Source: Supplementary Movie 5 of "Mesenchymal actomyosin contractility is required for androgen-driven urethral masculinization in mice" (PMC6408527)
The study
The authors culture 150 µm slices of embryonic mouse external genitalia, taken at E15.5, to study how androgen shapes the male urethra and what actomyosin contractility in the mesenchyme beside the urethral plate epithelium does in it. Slices are cultured with the androgen DHT, with or without blebbistatin, an inhibitor of nonmuscle myosin II.

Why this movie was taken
It is one of two cell-tracking movies (4 and 5) made from confocal live imaging of male slices, control and blebbistatin-treated. From the order in the text, this is probably the blebbistatin-treated slice (100 µM with DHT), but the caption does not say so. Single greyscale panel, apparently stitched from tiles; no fluorescent marker is stated. Black dots appear to mark individually tracked mesenchymal cells and magenta lines their recent paths (Imaris software); the paper gives no colour key. No structure is labelled. Scale bar 50 µm. Frame interval and total time are not given.

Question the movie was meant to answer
How do individual mesenchymal cells move in this slice, how far, and is there any common direction?

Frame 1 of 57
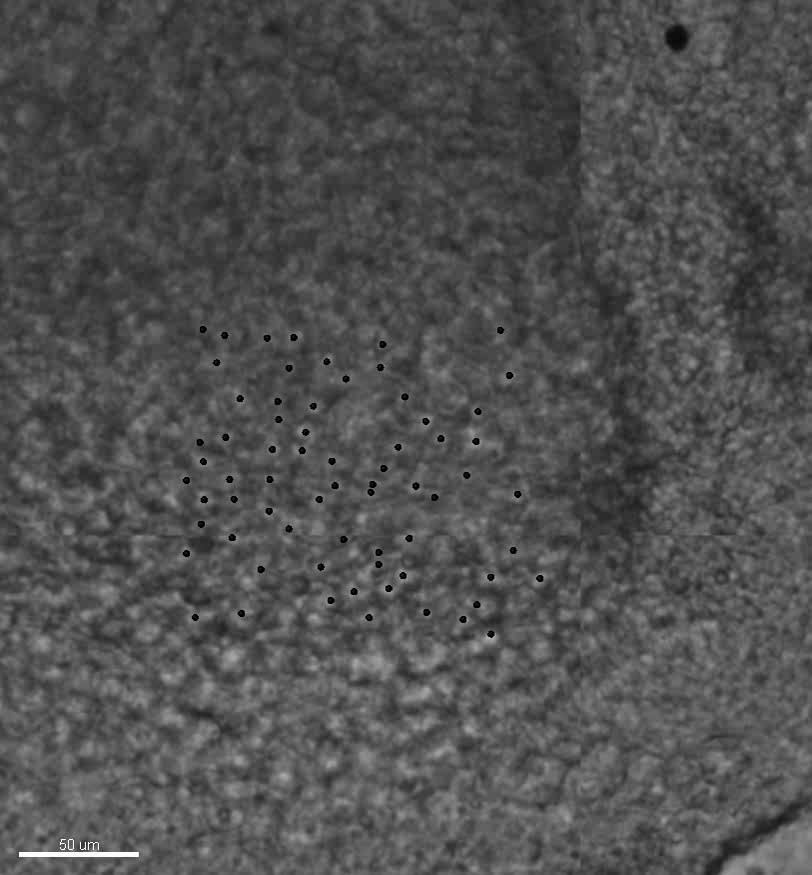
This slice holds two tissues that together shape the male urethra: the urethral plate, an epithelial sheet running along the midline of the genital tubercle, and the loose mesenchyme beside it. In male embryos, mesenchymal cells respond to androgen through the androgen receptor, and around E15.5 to E16.5 the tissue on both sides closes toward the midline, making the urethra a tube within the penis. Mesenchymal cells crawl by pushing out actin-rich protrusions and using nonmuscle myosin II to pull on their matrix and neighbours and retract their rear. Blebbistatin blocks that myosin, so if this is the treated slice, as is probable, the tracks test how much movement and shared direction survive without contractility.

At the start the mesenchyme is a continuous, densely packed cell field, with contrast coming from the tissue itself. Roughly 65 tracked cells are scattered through a patch about 150 by 130 µm, with no obvious rows or clusters. The finer-grained tissue flanking the patch, beyond a darker band, may be epithelium, but a tile seam lies close to that change in texture, so I hold this loosely. No cell has a path yet, so speed and direction are still unknown.

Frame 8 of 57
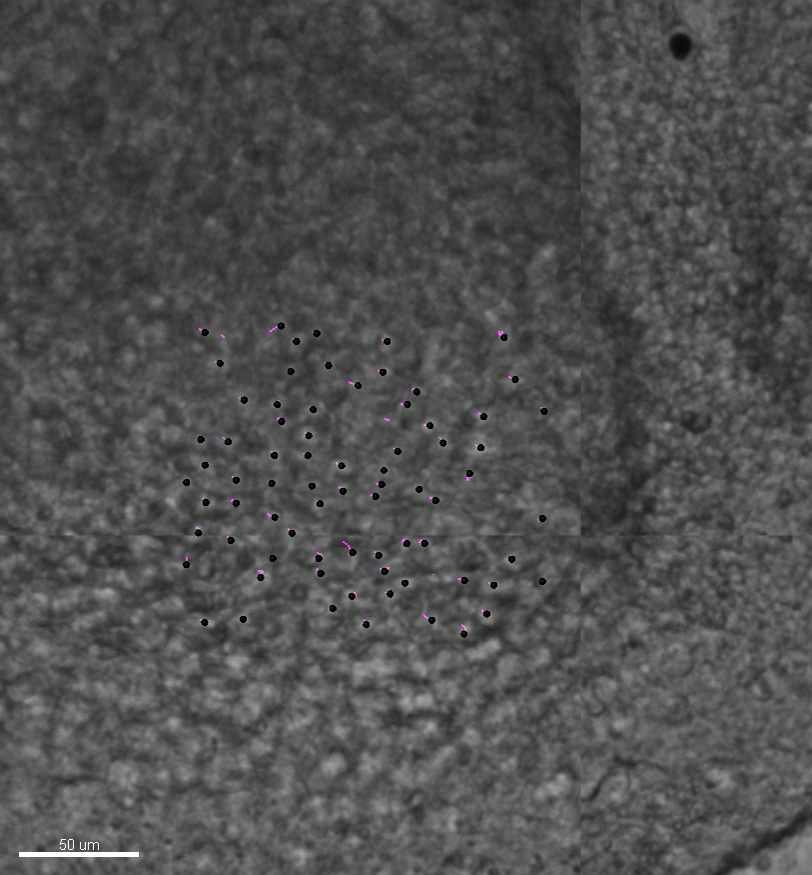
Most mesenchymal cells are shifting only slightly and keep their neighbours, so the tissue is not yet rearranging much. Typical net displacements are about 2-4 µm, well under a cell diameter. Many share a bias toward the finer-grained flanking tissue and the slice's free edge, but that flank and a dark body well outside the tracked patch shift about 2-4 µm in nearly the same direction. Much of the shared motion is therefore probably the slice drifting or deforming, not directed migration. It is not purely rigid: tissue beside the slice margin moves about 6 µm outward, two to three times farther than the patch, so the slice is probably also spreading at its free edge.

A few cells move independently: one at the patch border travels roughly 8 µm across the drift, and another inside it about 7 µm while its neighbours move less. These cells are probably squeezing through gaps by protrusion. Weak, uncoordinated movement would fit myosin II inhibition, but with no frame interval or control here, it cannot be attributed to that. Dots that appear or vanish, some leaving orphaned paths, probably reflect tracks starting or ending rather than division or death.

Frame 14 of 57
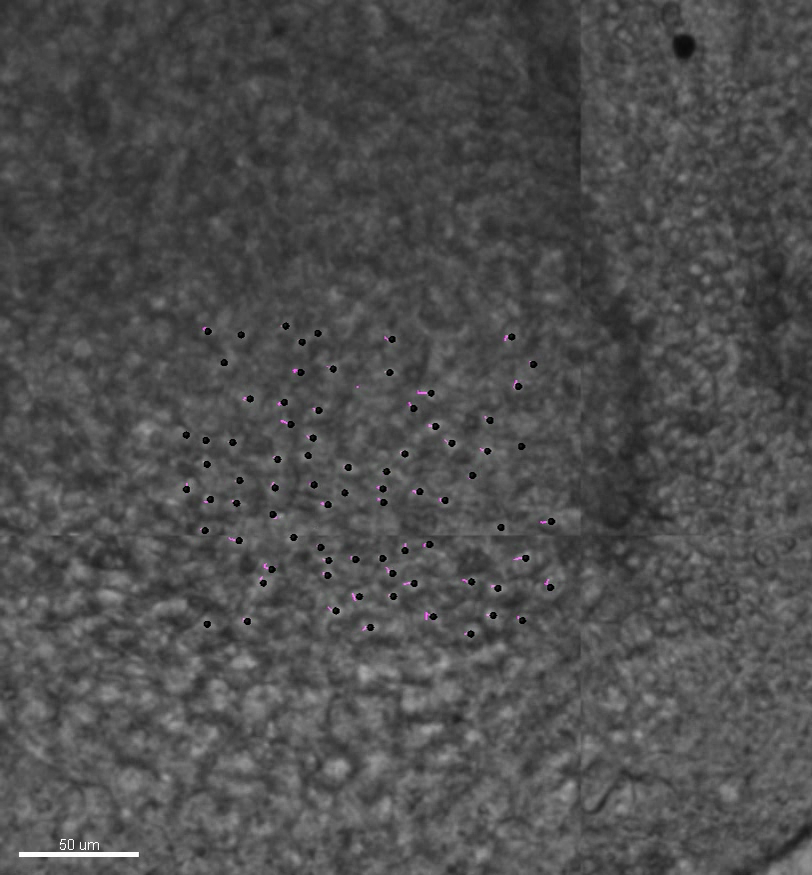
The mesenchyme keeps creeping as a loosely cohesive sheet: most tracked cells move another 1-4 µm in the direction of the finer-grained flanking tissue, while neighbours largely stay together. They gain little on that tissue, however, because the flank itself shifts about 2-3 µm the same way. The shift is uneven across the whole slice. Cells on the far side of the patch and the tissue beyond them move about 1-2 µm, those nearest the flank more often 3-4 µm, and a dark strand near the slice's free edge about 5-6 µm, mostly outward, whereas the dark body moves only about 1 µm. Rigid drift, which I leaned on earlier, therefore cannot explain all of it. The slice is probably also stretching and spreading toward its free edge, carrying cells passively, although some directed crawling remains possible.

A few cells exceed their surroundings: one inside the patch and one near the flank each advance about 6 µm, much of it late in the interval, suggesting brief slips between neighbours. Lower myosin tension could allow such spreading, but these frames cannot test that.

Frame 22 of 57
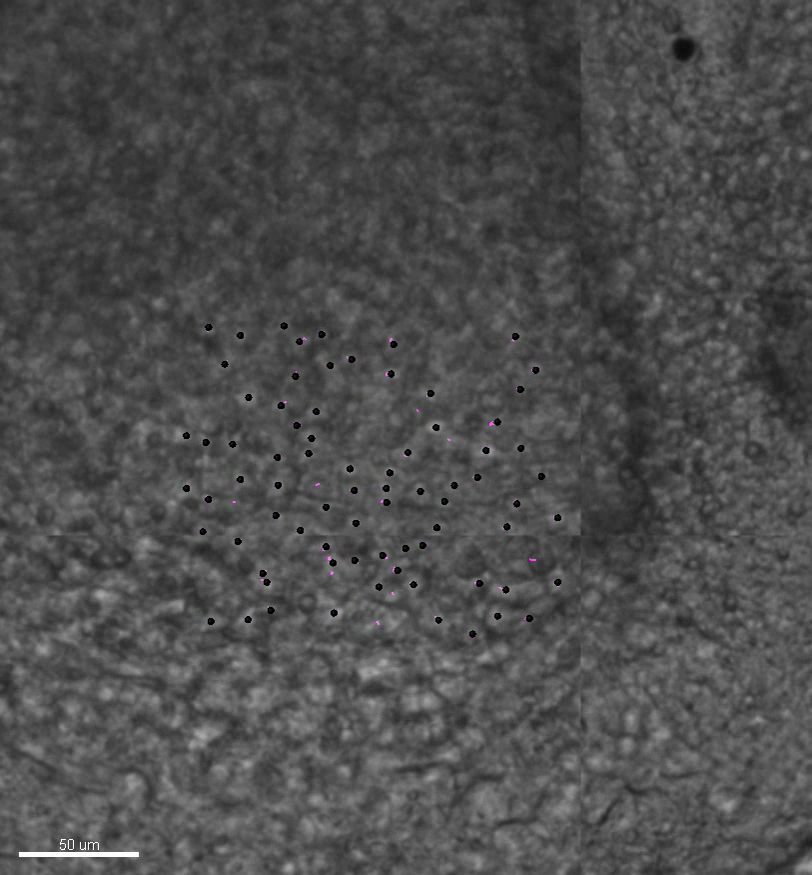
The mesenchyme keeps deforming unevenly, with no sign of a collective stream. Cells nearest the flanking tissue creep another 2-4 µm, mostly flankward. The flank's own texture follows by well under 1 µm here, so these border cells seem to close on it slightly. Cells on the far side mostly stay within 1-2 µm, in mixed directions, and a few drift backward. Tissue at the slice margin, with the dark strand beside it, moves outward by about 5-6 µm while the dark body shifts only about 1 µm. The slice is therefore still spreading at its margin, but that motion points mainly to the free edge, so it does not by itself explain the flankward creep. Local crawling, or stretch at the patch border, could.

Within the patch, neighbours stay largely together. One interior cell keeps almost the same position even though its short path flips from one side to the other, so it probably jostles back and forth rather than migrating, although tracking jitter could look similar. Such poor persistence would fit cells that protrude but cannot pull themselves forward without myosin II; dense packing could produce it too. Several tracks end or start here, so long-term displacement is known for only some cells.

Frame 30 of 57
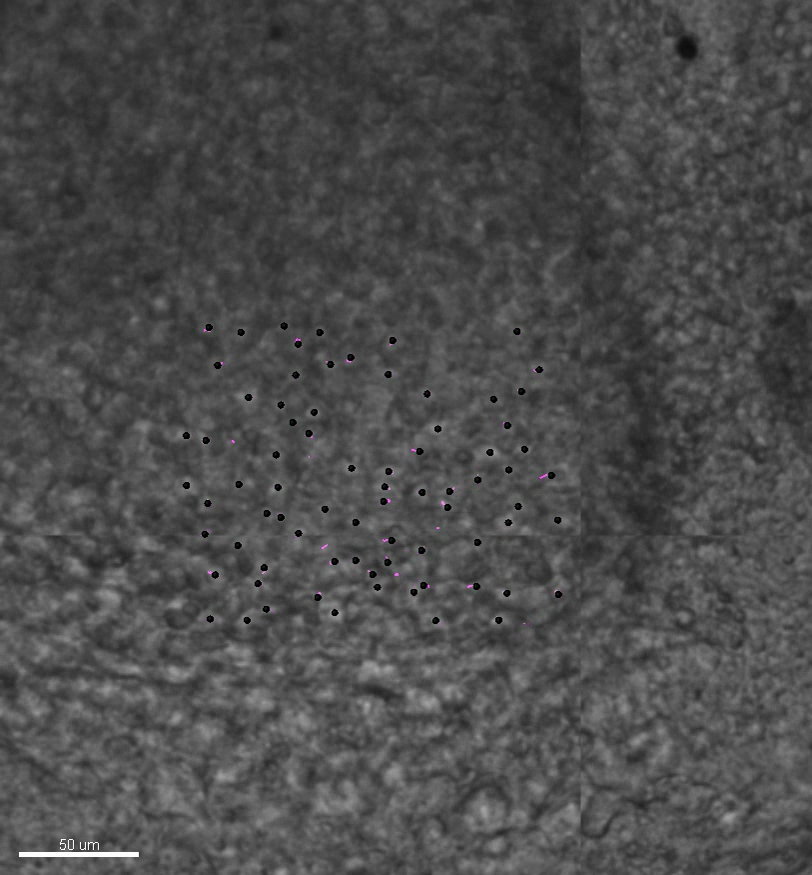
The mesenchyme is now mostly jostling in place. Most cells that can be followed shift only about 0-2 µm in mixed directions and keep their neighbours, so the flankward creep seen earlier has weakened inside the patch.

The larger moves belong to single cells and do not all agree. Two near the flank and one in the middle of the patch advance about 4-5 µm flankward, one at the same border moves about 5 µm alongside the flank toward the free-edge side, and one on the far side backs away by about 3-4 µm. The move toward the free-edge side builds up in small steps over many frames, so it is a slow creep. Another cell moves several micrometres away from the flank, then largely reverses, so it gains little ground. These cells probably protrude into gaps but make poor lasting progress, consistent with weak myosin II traction, though crowding would also do this.

The slice margin has left view because it keeps spreading: tissue just inside it moves outward another 5 µm or so. Texture changes there suggest that some of the deformation is also in depth.

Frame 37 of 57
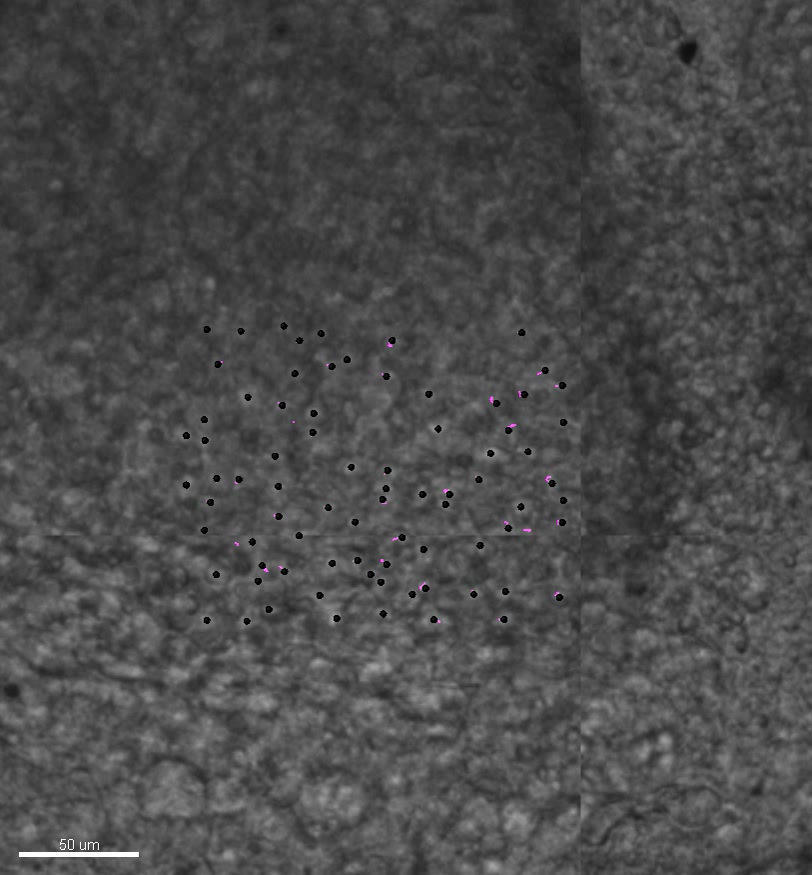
Most mesenchymal cells still jostle in place: across the far side and middle of the patch they end within about 0-2 µm of where they were and keep their neighbours. The change is near the flanking tissue, where several cells move about 2-3 µm toward the flank or the free-edge side. Part of this comes in one small shared step at the end, but tissue on every side of the patch takes the same step of slightly under 1 µm. That step is therefore the whole slice shifting, not coordinated crawling. Near the slice's free edge, deformation continues: tissue there moves outward by about 3-4 µm while most of the patch hardly follows.

Individual movement continues. One central cell advances about 4 µm flankward, while another near the free-edge side creeps about 3.5 µm, mostly toward that side, over several frames. The second cell shows that movement is not always a brief slip. Such sparse progress remains compatible with reduced myosin II traction, but equally with crowding. New dots near the flank are probably new tracks, not arriving cells.

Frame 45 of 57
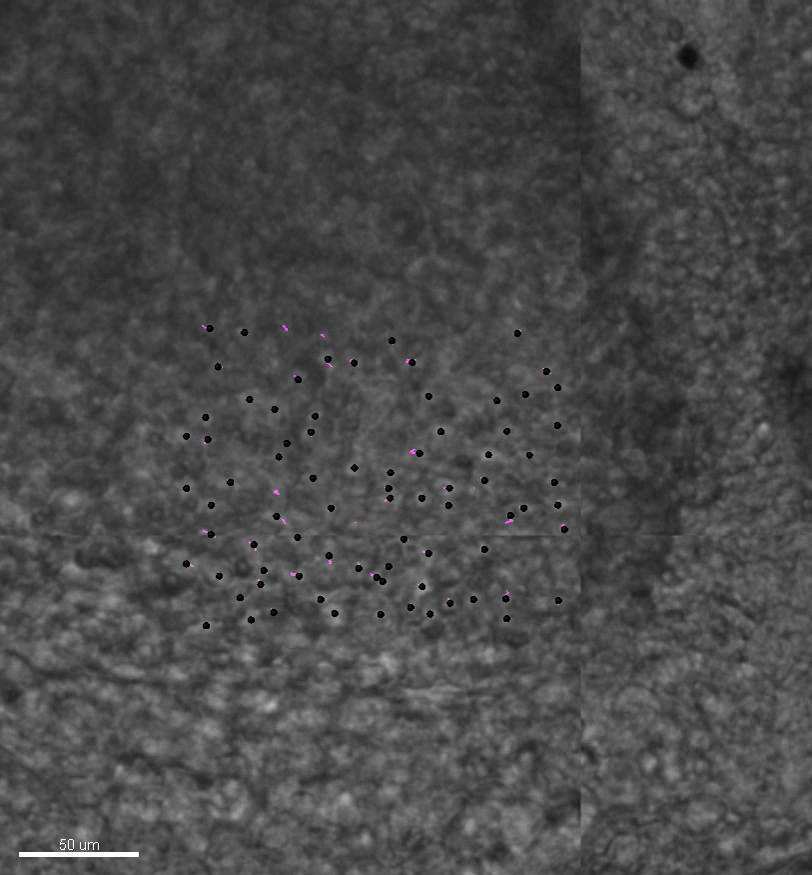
The mesenchyme remains a crowded, mostly stationary tissue in which single cells shift with little common direction. Most followed cells end within about 0-2 µm of where they were. The flankward creep does not resume beside the flank: several bordering cells sit about 2 µm back from it, although nearly 1 µm of that is a backward shift of the whole slice early on. Far-side cells instead ease about 1 µm toward the flank and the free edge.

Local neighbour relations do change. One cell near the free-edge side of the patch moves about 6 µm that way, half of it in an early step, widening the gap from an adjacent cell from roughly 6 to 10 µm. Nearer the flank, another creeps about 5 µm the opposite way over several frames, closing in on a neighbour, and a far-side cell advances about 6 µm flankward in several steps. Opposed moves within one patch are hard to explain by uniform drift; these cells are probably crawling or being squeezed locally. Movement without coordination fits reduced myosin II tension, but needs the control.

Tissue near the slice's free edge still spreads outward by about 4-5 µm, and the dark body moves about 2 µm the same way.

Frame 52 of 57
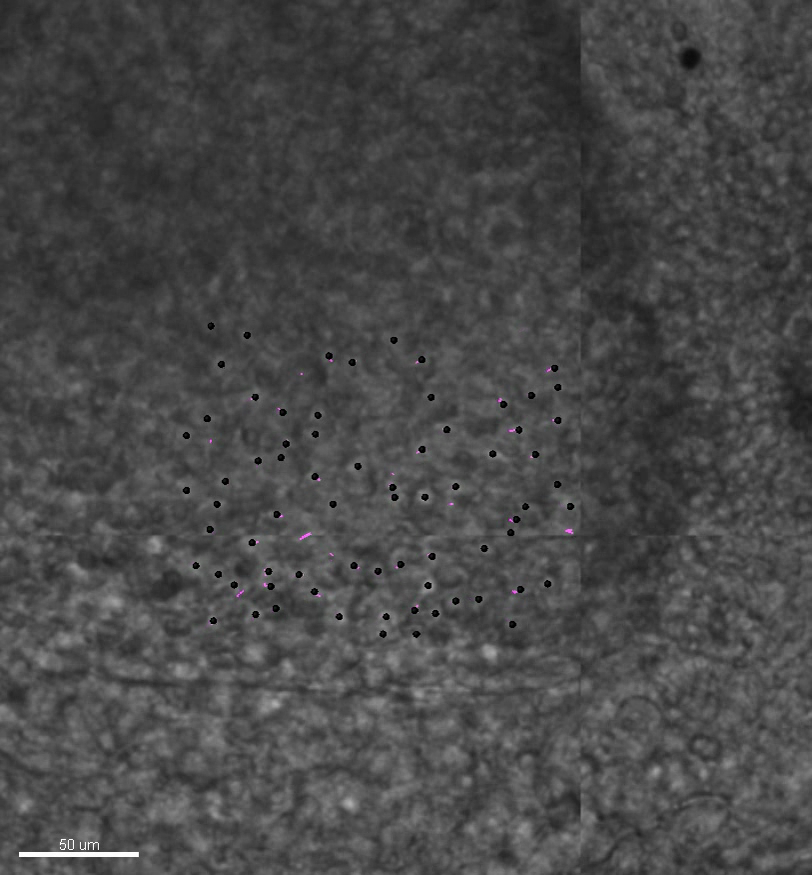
The mesenchyme regains a weak common bias without becoming a moving stream: most followed cells shift about 1-3 µm, usually flankward, and neighbours largely keep their arrangement. Most of this bias is passive, because untracked tissue around the patch, including the flank, moves about 1 µm the same way. Only cells nearest the flank exceed it clearly, by about 1-1.5 µm. Tissue near the free edge continues to spread outward by about 3 µm. A thin line beside the patch now extends along most of its width, and rounded outlines appear in nearby tissue, so a change in focal depth probably contributes there.

Superimposed on this, single cells move farther. One at the corner between flank and free-edge side travels about 7 µm obliquely over several frames, and two near the flank advance about 5 µm. Another on the free-edge side moves about 5-6 µm, mainly away from the free edge and slightly against the bias, while an interior cell steps about 5 µm flankward, then gives back much of it before its track ends. Some cells can evidently move within this packed tissue, but persistence varies. Reduced myosin II traction could limit it; crowding remains an equal alternative without the control.

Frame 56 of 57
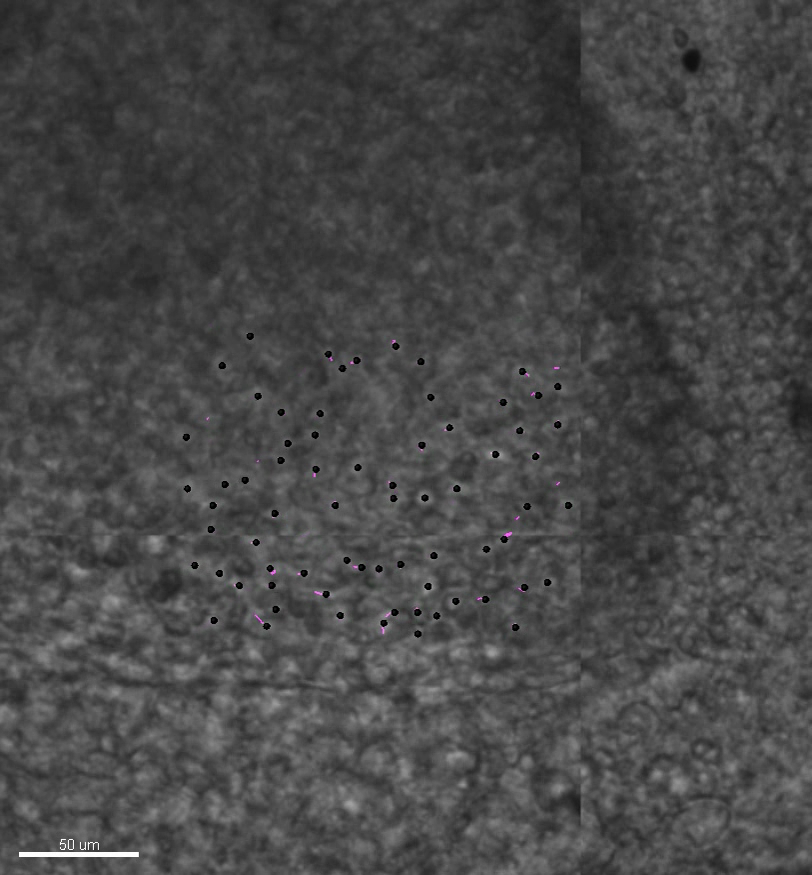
The mesenchyme ends this stretch as it has behaved for most of the movie: a packed tissue that keeps its arrangement while a few cells move on their own. Most followed cells shift only about 0-2 µm. Those closest to the flanking tissue barely advance, so the weak common bias has faded there.

The clearest movers lie along the border facing the thin line. One travels about 6-7 µm obliquely toward that line and the flank, and another about 5 µm flankward, both over several frames. Nearby, a cell moves about 4 µm away from the line while neighbours hardly move, which favours local crawling or squeezing over drift. Near the flank, one cell jitters, then steps back about 4 µm at the end.

Mesenchymal cells here can thus move, but show little shared or sustained direction. That fits poor traction with myosin II inhibited, but also crowding; the control must decide. The short displayed paths and interrupted tracks leave total travel uncertain.

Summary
Mesenchyme beside the urethral plate helps close the male urethra: androgen raises its myosin and its contractility, which is thought to push laterally on the urethra (PMC9280649). Blebbistatin should weaken that force. This is probably the treated slice, but that is not confirmed. Only frame numbers give time, and twelve of the 57 frames repeat the one before.

The mesenchyme stays densely packed and largely keeps its arrangement. From frames 1 to 22 it creeps unevenly in the direction of the finer-grained flank, cells nearer the flank moving farther. By frame 30 most cells jostle within 0-2 µm. A step near frame 37 and most of the bias at frame 52 are shared by tissue outside the patch. Throughout, single cells make moves of about 4-8 µm, some opposed to their neighbours, some reversing. Meanwhile tissue near the slice's free edge spreads outward all through the movie, about 33-36 µm in total, at roughly 1 µm per new image early and half that late.

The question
Largely answered in relative terms. Most cells move about 0-4 µm between sampled frames, and a few about 5-8 µm. Twenty-five tracks linked from start to end have a median net displacement near 8 µm: about 4-8 µm on the far side and about 15-19 µm for four nearest the flank, though long links may include swaps. Paths wander: over 11 distinct images a cell travels about 10 µm but nets about 3 µm. A weak flankward bias exists, but the flank itself moves about 7-9 µm that way, so much of it is not migration.

The companion Movie 4, probably the control, looks very different. Over 11 images its cells net about 16 µm along nearly straight paths, almost all in one direction, and the tissue around them flows too. That supports loss of coordinated movement when myosin II is blocked, if the treatments are as supposed and image intervals match; it is one slice each. Absolute speeds remain unknown.

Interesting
1. Displacement rises from the far side, across the patch, to the flank, while the free edge spreads outward. This could be tissue stretching as tension relaxes, slice flattening, growth or cell crawling. I am fairly sure of the gradient and unsure of its cause. Beads in the matrix, or laser cuts with and without blebbistatin, would separate passive strain from crawling.

2. Cells in the same patch move in opposite directions, and some reverse (frames 30, 45 and 56), whereas Movie 4 shows a shared flow. Protrusion may continue without enough traction or tension for persistence, or crowding may squeeze cells. I am fairly sure of the contrast, less so of its mechanism. Sparse membrane and actin labelling, followed by drug washout, would show whether protrusions lead the moves and shared direction recovers.

3. A thin line beside the patch, already distinct at its far-side end at frame 30, extends across most of the patch's width by frame 52, and some of the clearest late movers lie along that border. It could be a fold, a matrix fibre or a tissue boundary. Confidence is low because focal depth may have changed. Z-stacks with laminin, collagen and E-cadherin staining would identify it.

